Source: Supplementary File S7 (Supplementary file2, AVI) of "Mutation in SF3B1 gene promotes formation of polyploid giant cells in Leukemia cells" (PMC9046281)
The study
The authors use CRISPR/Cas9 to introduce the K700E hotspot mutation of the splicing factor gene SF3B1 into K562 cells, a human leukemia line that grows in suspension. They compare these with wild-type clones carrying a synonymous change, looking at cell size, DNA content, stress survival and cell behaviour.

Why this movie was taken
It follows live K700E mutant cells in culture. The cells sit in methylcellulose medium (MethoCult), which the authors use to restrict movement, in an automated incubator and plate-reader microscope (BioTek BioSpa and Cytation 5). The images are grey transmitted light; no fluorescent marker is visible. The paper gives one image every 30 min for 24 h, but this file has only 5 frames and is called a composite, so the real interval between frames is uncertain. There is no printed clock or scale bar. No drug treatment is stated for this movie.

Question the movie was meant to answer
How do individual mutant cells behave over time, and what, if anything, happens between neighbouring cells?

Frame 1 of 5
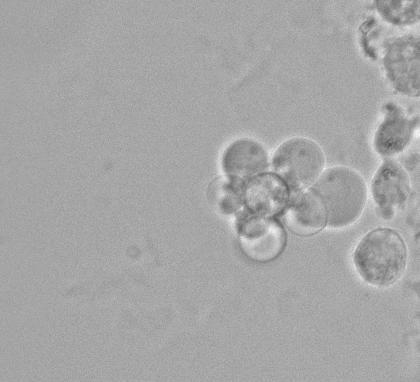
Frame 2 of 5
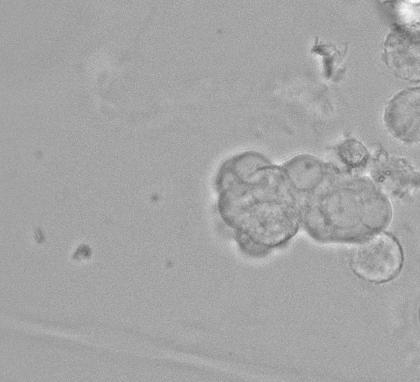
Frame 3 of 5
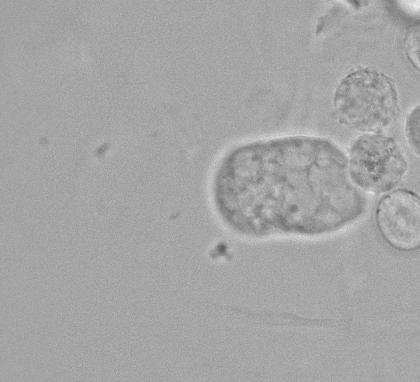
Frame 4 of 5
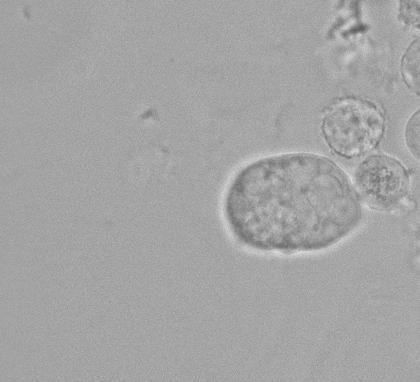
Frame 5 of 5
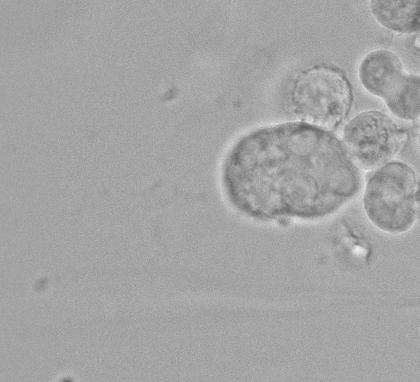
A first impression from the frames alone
Rounded internal compartments become distinct, including one bounded by a curved rim at the tip. Seen: branching partitions in frame 3, a thin curved line just inside the contact end in frame 4, and several pale rounded bodies in frame 5, one capped by a dark curved rim at the tip. Inference: a curved second boundary close under the outer edge could be an enclosed cell inside a vacuole, while several similar pale bodies could be nuclei of a syncytium or polyploid cell. Cell-in-cell entry, fusion and failed division make different predictions for these bodies.

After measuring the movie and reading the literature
Giant leukemia cell keeps its rounded internal bodies
In the single giant leukemia cell filmed, four pale round bodies keep roughly the same places over the last three frames and no touching neighbour is seen to be swallowed, so they may well be several nuclei, although no stain shows what they are.

The question is what the rounded things inside one giant K562 cell are, and whether they mean that a neighbour has been taken in. No stain or optical section exists for this cell, so their identity is untested. Everything below concerns one cell in three frames.

The bodies are there. Pale rounded areas separated by dark material are visible in frames 3-5. A single frame proves little, because scrambled texture yields discs almost as convincing. Time does better: 4 of 6 bodies found blindly in frame 5 have partners in both earlier frames within 10 px, against 0.32 expected by chance (P = 0.0007) and at most 2 with mirrored positions. The result holds for windows of 8-15 px and fades at 6 px (1 of 6). Two bodies, including the large central one, are not matched.

The change described by the first reader is not supported. Similar bodies are already clear in frame 2. The tip body does not sharpen (10.0, 5.6 and 9.2 grey levels in frames 3-5), and only 1 of 3 measured bodies gains contrast. The thin curved line of frame 4 has counterparts in frames 3 and 5.

Entry of a neighbour during these frames is unlikely. The outline falls from 11343 to 10091 px as the giant rounds, and touching cells are seen outside it in each frame. Neighbours were judged by eye, not tracked, and entry before frame 3 is possible.

Several nuclei are the likeliest explanation, at about 55%. The bodies are several, smaller than whole cells and roughly fixed. Other K700E giants in the paper contain three round abutting nuclei with membrane stain at the cell border (Fig. 2D), four nuclei or two. Against this, no such clear pale disc could be recognised in 5 views of neighbouring cells, so the imaging has not been shown to reveal nuclei. The main rival, about 25%, is cells, blebs or partitions left from the cluster of frames 1-2. Whether that cluster fused, as the authors state, or was one giant failing to divide, is not settled here.

Multinucleation by failed division is known from live imaging of blood-cancer and sarcoma cells, and cells inside giants have been resolved with labels in ovarian cancer. What remains new is a small description of one cell. A membrane label with a DNA stain on one live giant would separate nuclei from enclosed cells; LAMP1 would test a vacuole.

Verdict: four persistent bodies in one cell; no demonstrated emergence; perhaps nuclei; the enclosed-cell reading neither shown nor fully excluded.

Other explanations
(1) Cells, blebs or membrane partitions left from the frame 1-2 cluster, after incomplete fusion or failed division: about 25%. For: frame 2 has two lobes and pale bodies with dark dots, frame 1 has smooth balloons with dark dots, and branching partitions remain in frame 3. Against: the outline is smooth by frame 4; bodies cannot be linked one by one from frames 1-2.
(2) Enclosed cell in a vacuole: about 7%. For: second curved line near the contact end in 3 of 3 frames. Against: no area gain, touching cells still outside, bodies below whole-cell size, no pale vacuole gap seen, line already present in frame 3. A neighbour's loss was judged by eye, not tracked. Entry before frame 3 is not excluded, and area in one plane does not measure volume.
(3) Optical effects (folds, fringes, overlapping edge): about 10%. For: the frame-4 line runs near-parallel to the edge; single-frame discs barely beat scrambled texture. Against: bodies persist while the giant rounds and moves.
(4) Ordinary vacuoles: about 3%. For: Fig. 5A shows a clear round body in a live giant. Against: grey, textured interiors here.

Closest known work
Nearest: PMC9046281 (source, opened). Same K700E giants, shown multinucleated by Hoechst with membrane stain and by FISH; the movie is read as fusion. Left over: only that four unlabelled bodies of one live giant persist over three frames, a small descriptive addition.
PMC9957731 (opened): labelled ovarian-cancer giants show multinucleation without cytokinesis, cells inside giants, loss of their membranes, and entosis. Same kinds of body, resolved with markers; no SF3B1, not leukemia.
PMC4416800 (opened at passages): live imaging of Hodgkin lines; furrow ingresses and regresses to give binucleated cells. A blood-cancer precedent for failed division; no inner bodies of a giant followed.
PMC5432067 (opened at passages): states that Reed-Sternberg giants form by incomplete cytokinesis and re-fusion of sisters, citing PMC3870723, which could not be opened.
PMC2669054 (opened at passages): sarcoma cells; most multinucleation by failed cytokinesis, one cell apparently by fusion.
PMC5505699 (opened at passages): entosis with LAMP1/LC3-marked vacuoles in epithelial cells; those marks are untested here.

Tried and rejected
Phase-scrambled texture as main null: weak, real best 9.4-10.0 against 95% level 9.2-9.6. Replaced by persistence, then checked at five match windows and with mirrored positions.
Recognising nuclei in neighbours as a positive control: not achieved in 5 views.
Straightened edge map: spoiled near the contact in frame 4 by a mask error; replaced by a direct section.
Automatic outlines in frames 1-2: miss balloons or include neighbours; no growth claim made from them.
Frame-1 volume from hand-placed circles (about 4.7e5 px3 against 6.6-7.7e5 px3 for the giant): too assumption-laden to separate fusion from a blebbing cell.
Smooth-texture test of balloons: inconclusive; two of three resemble the neighbours.
Hand-placed frame-2 counterparts of the bodies: identity unproven, not used as tracking.

